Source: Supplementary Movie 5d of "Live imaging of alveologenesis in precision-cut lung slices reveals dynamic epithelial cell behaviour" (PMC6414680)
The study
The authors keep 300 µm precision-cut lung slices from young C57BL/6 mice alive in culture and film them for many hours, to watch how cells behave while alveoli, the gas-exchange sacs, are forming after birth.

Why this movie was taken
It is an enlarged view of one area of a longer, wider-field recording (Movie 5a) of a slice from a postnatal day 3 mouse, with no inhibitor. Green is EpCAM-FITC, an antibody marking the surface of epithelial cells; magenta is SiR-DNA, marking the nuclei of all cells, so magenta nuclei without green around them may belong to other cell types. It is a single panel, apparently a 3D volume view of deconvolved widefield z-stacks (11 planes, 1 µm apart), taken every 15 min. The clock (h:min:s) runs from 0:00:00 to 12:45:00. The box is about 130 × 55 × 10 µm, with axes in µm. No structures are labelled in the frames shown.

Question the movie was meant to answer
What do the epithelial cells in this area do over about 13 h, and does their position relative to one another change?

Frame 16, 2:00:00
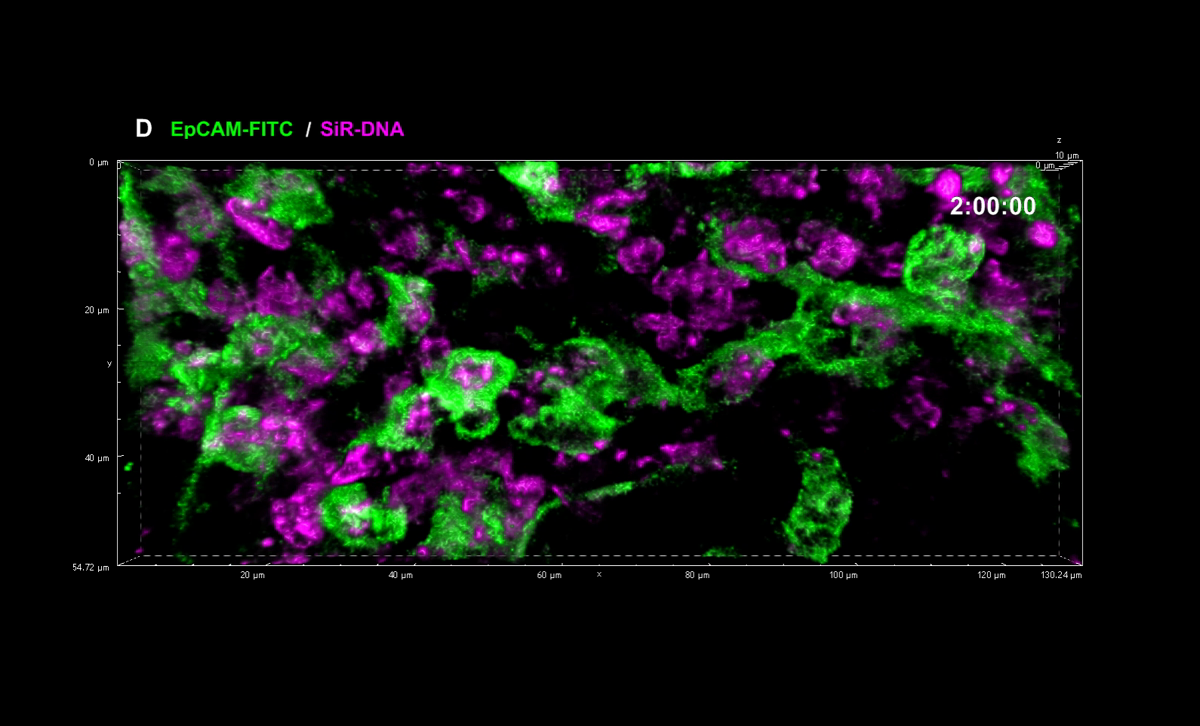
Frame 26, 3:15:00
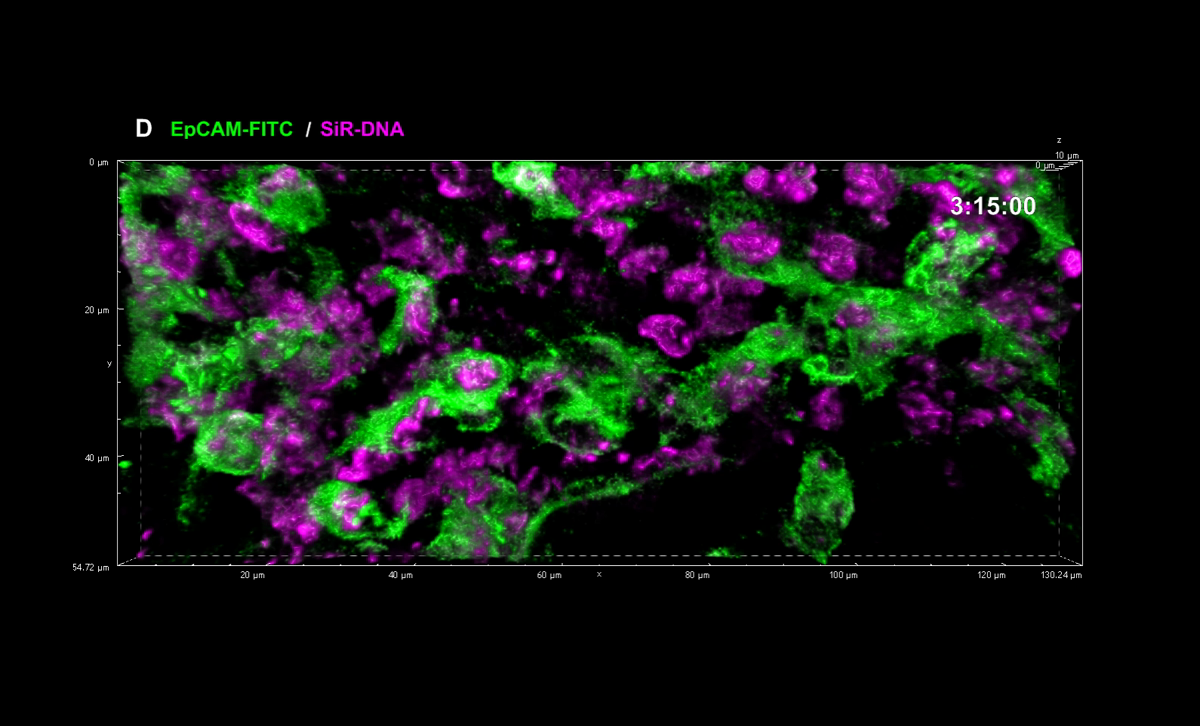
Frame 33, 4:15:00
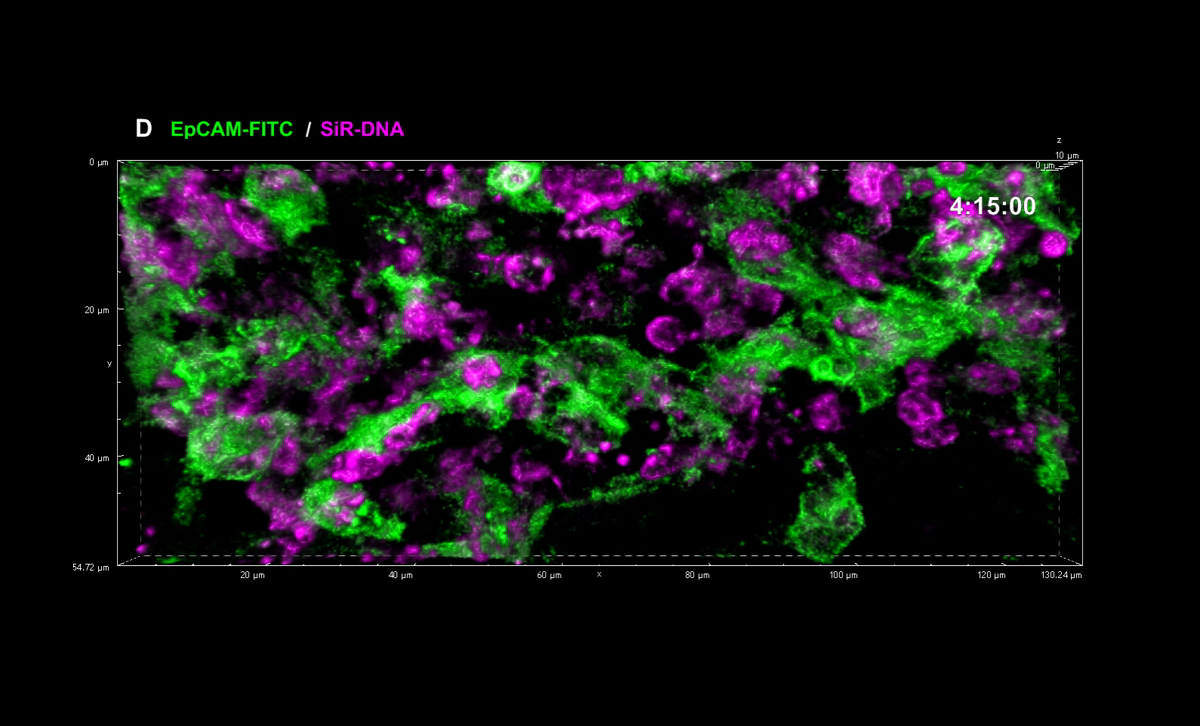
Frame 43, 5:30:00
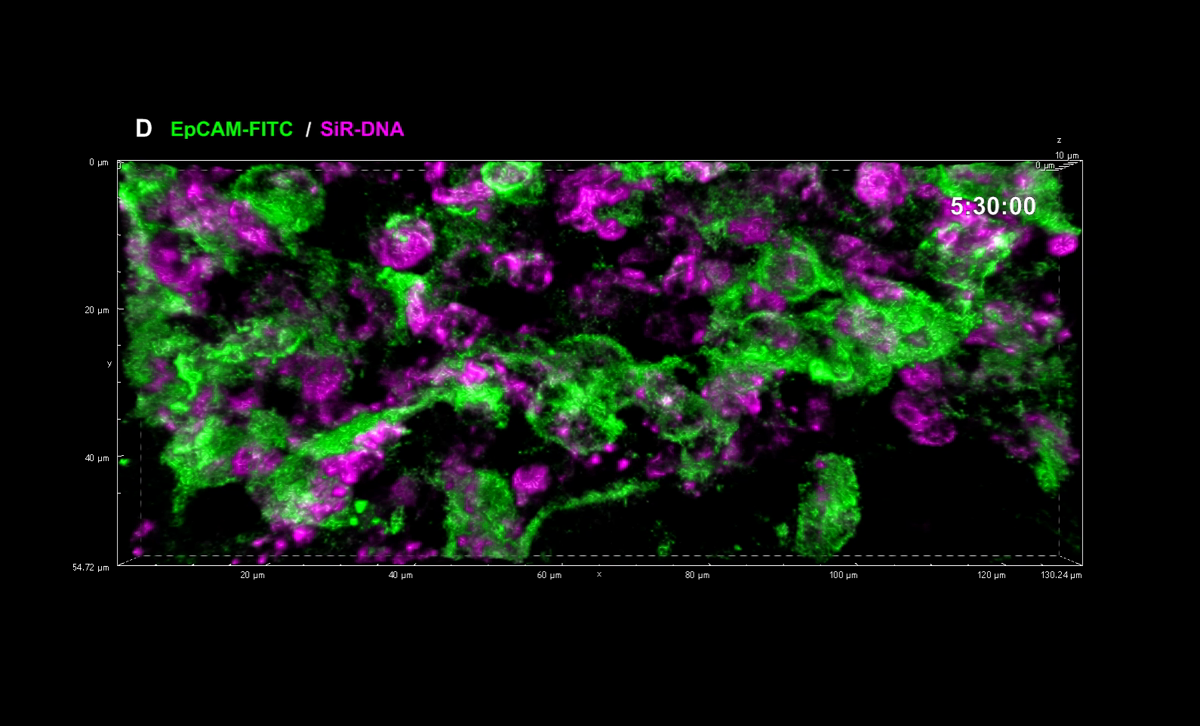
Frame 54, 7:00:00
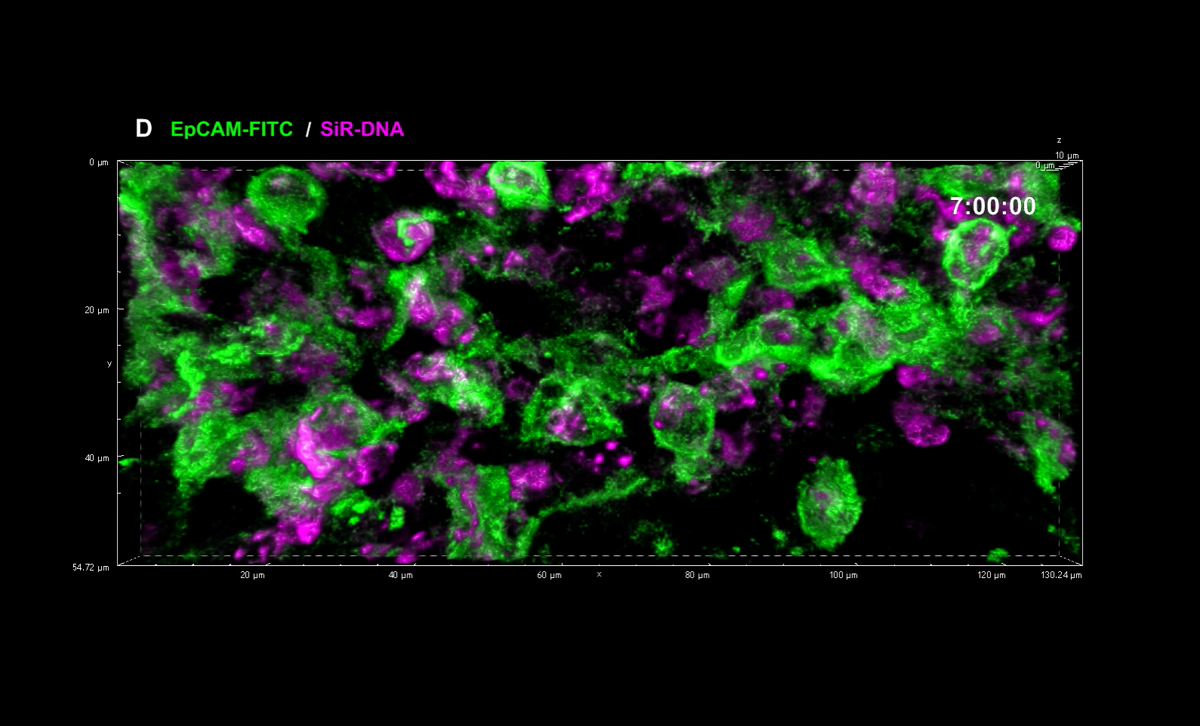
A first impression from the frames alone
One cell drags a thinning EpCAM-positive tail for hours, drops it within one interval and rounds up beside new neighbours. Seen: from about 2:30 an oblique band tapers and slides toward the lower-left group while the central cell stays put. The link behind thins, is lost by about 6:30, and the cell becomes broad and round against its new group. A second, two-lobed cell moves to the same place. Inference: this is individual epithelial crawling with slow rear detachment and real neighbour exchange, not slice drift, because nearby cells hold position. The usual account of alveologenesis stresses myofibroblasts and elastin, so autonomous epithelial exchange deserves a second look.

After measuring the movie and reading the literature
Two lung cells move into a neighbouring cluster
In one living slice of newborn mouse lung, two of two followed epithelial cells shift 7 to 10 µm into a neighbouring cluster while five comparison cells barely move; one stays joined to its old neighbour by a strand that weakens abruptly, but who owned that strand and why the cell then looks round cannot be told.

What cannot be decided comes first: this is a projection sampled every 15 min with every epithelial cell labelled alike, so strand ownership, depth and force are untested, and tail loss is one event in one recording.

Alveoli form in mice after birth, and the source paper argues that epithelial cells move to build them. The first reader saw a cell drag a tail, drop it and round up in a new group, with a second cell going to the same place.

The movement is real. Template tracking moves the first cell's band and its nucleus's rear tip 6.9 µm, and the second cell 6.9 µm; five of five controls move 0.2-1.5 µm. Edges give about 10 µm, the middle of the first nucleus only 3.4 µm, and regional correlation 2.5 µm, so distance depends on the feature followed. Drift does not explain it.

The ending is much less secure. Link strength falls from 103 to 56 grey levels in one interval, but it did not decline steadily before, and it partly returns at 8.0-8.75 h before fading late. The two cells are outlined separately from the first frames, and bright material stays with the central cell: the strand may be two cells parting. The rounding falls in the same step, and that step holds the two lowest of 2,419 DNA-channel tile comparisons from f20 on, while green change is less extreme. Some 45 µm² of bright DNA appears and the excess is gone by 7.5 h, with green area flat. Another nucleus arriving over or under the cell would do this; so could the mover's own nucleus turning, since 63% of the new signal overlies EpCAM. Calling it recoil is not justified.

Autonomous crawling is inferred. Later work reports that an MLCK inhibitor stops epithelial movement, read there as mesenchymal dependence. The blebbistatin movie cannot serve as control for the strand because its EpCAM is broken into patches.

The source paper already presents this area as cell clustering, circled in Fig. 3, drawn in Fig. 9a, with single-cell distances in Fig. 2: 6% of P3 cells move 6-13 µm in 8 h. A reviewer's focal-drift objection was answered with this movie. Later papers repeat clustering and motility. Passages I read do not mention the link. The full sequence was seen in none of four other movies, sampled as stills.

Verdict: ordinary clustering seen closely, plus one ambiguous detachment. Faster, deeper stacks with mosaic membrane labelling would decide.

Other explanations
(1) Another nucleus or cell, possibly EpCAM-negative, arrives over or under the mover at 6.5 h and hides or pushes it. FOR: 45 µm² of new bright DNA in one step, the two lowest of 2,419 red tile comparisons, green area flat, signal gone by 7.5 h; bright transient nuclei appear nearby, f58-f66; the paper mentions rapid presumed neutrophils in brightfield. AGAINST: the green outline changes too and 63% of the new DNA overlies EpCAM, so it could be the mover's own nucleus turning or rising. Contributes to the rounding step: 0.5.
(2) Movement in depth within the 10 µm projected box. FOR: abrupt change, partial return of the link. AGAINST: 5 of 7 control regions near their medians in that step, so no global focus jump. 0.3.
(3) The strand is two touching cells parting, not a tail. FOR: two outlines from the first frames, bright material remaining with the central cell. 0.55; compatible with real movement.
(4) Slice or layer drift. Against: 5 of 5 tracked controls 1.5 µm or less; authors aligned XY. The +3.0 µm top-right regional shift is opposite in direction. 0.03.
(5) Passive pulling by unlabelled mesenchyme: untested here. PMC11949025 reports that an MLCK inhibitor arrests epithelial movement and reads it as mesenchymal dependence. Substantial share: 0.35.
(6) Damage in culture: second cell leaves fragments; authors report viability after 16 h. 0.2.
These are not mutually exclusive.

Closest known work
Nearest: PMC6414680 (source; opened, passages and Figs 2, 3, 6, 9): same movie, same individual movement into a cluster, same distance range. Left as new: only the link and its abrupt weakening, 1 event, mechanism unknown. PMC11949025 (opened, passages): individual and grouped epithelial cells cluster, extrude and flatten in slices, F-actin at the leading edge of extending type 2 cells, cites agreement with the P3 antibody-labelled work; no link release in passages read. PMC7658195 (opened, passages): same method and age, wild-type mean 2.50 µm in 13 h, motile class 5-11 µm, reduced in Vangl2 mutants; no link release in passages read. PMC10881163 (abstract only, not opened): fibroblasts show irregular, abrupt retractions of a narrow trailing edge; different cell type.

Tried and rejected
Slice drift (5 of 5 tracked controls 1.5 µm or less). Global focus jump or splice at f51 (5 of 7 control regions near medians; central red 0.78 and top-right green 0.80 did dip). Display step: none in sampled frames. First ROI set and µm in checks used a wrong scale and some misplaced controls; redone in checks. Automated nucleus-tip tracker failed, replaced by template tracking. Path measure validated: central-right and isolated-sheet paths read near zero where cells are separate. Division as cause of rounding: no daughter pair in sampled frames to f76. Blebbistatin as a negative control: not usable, EpCAM patchy.

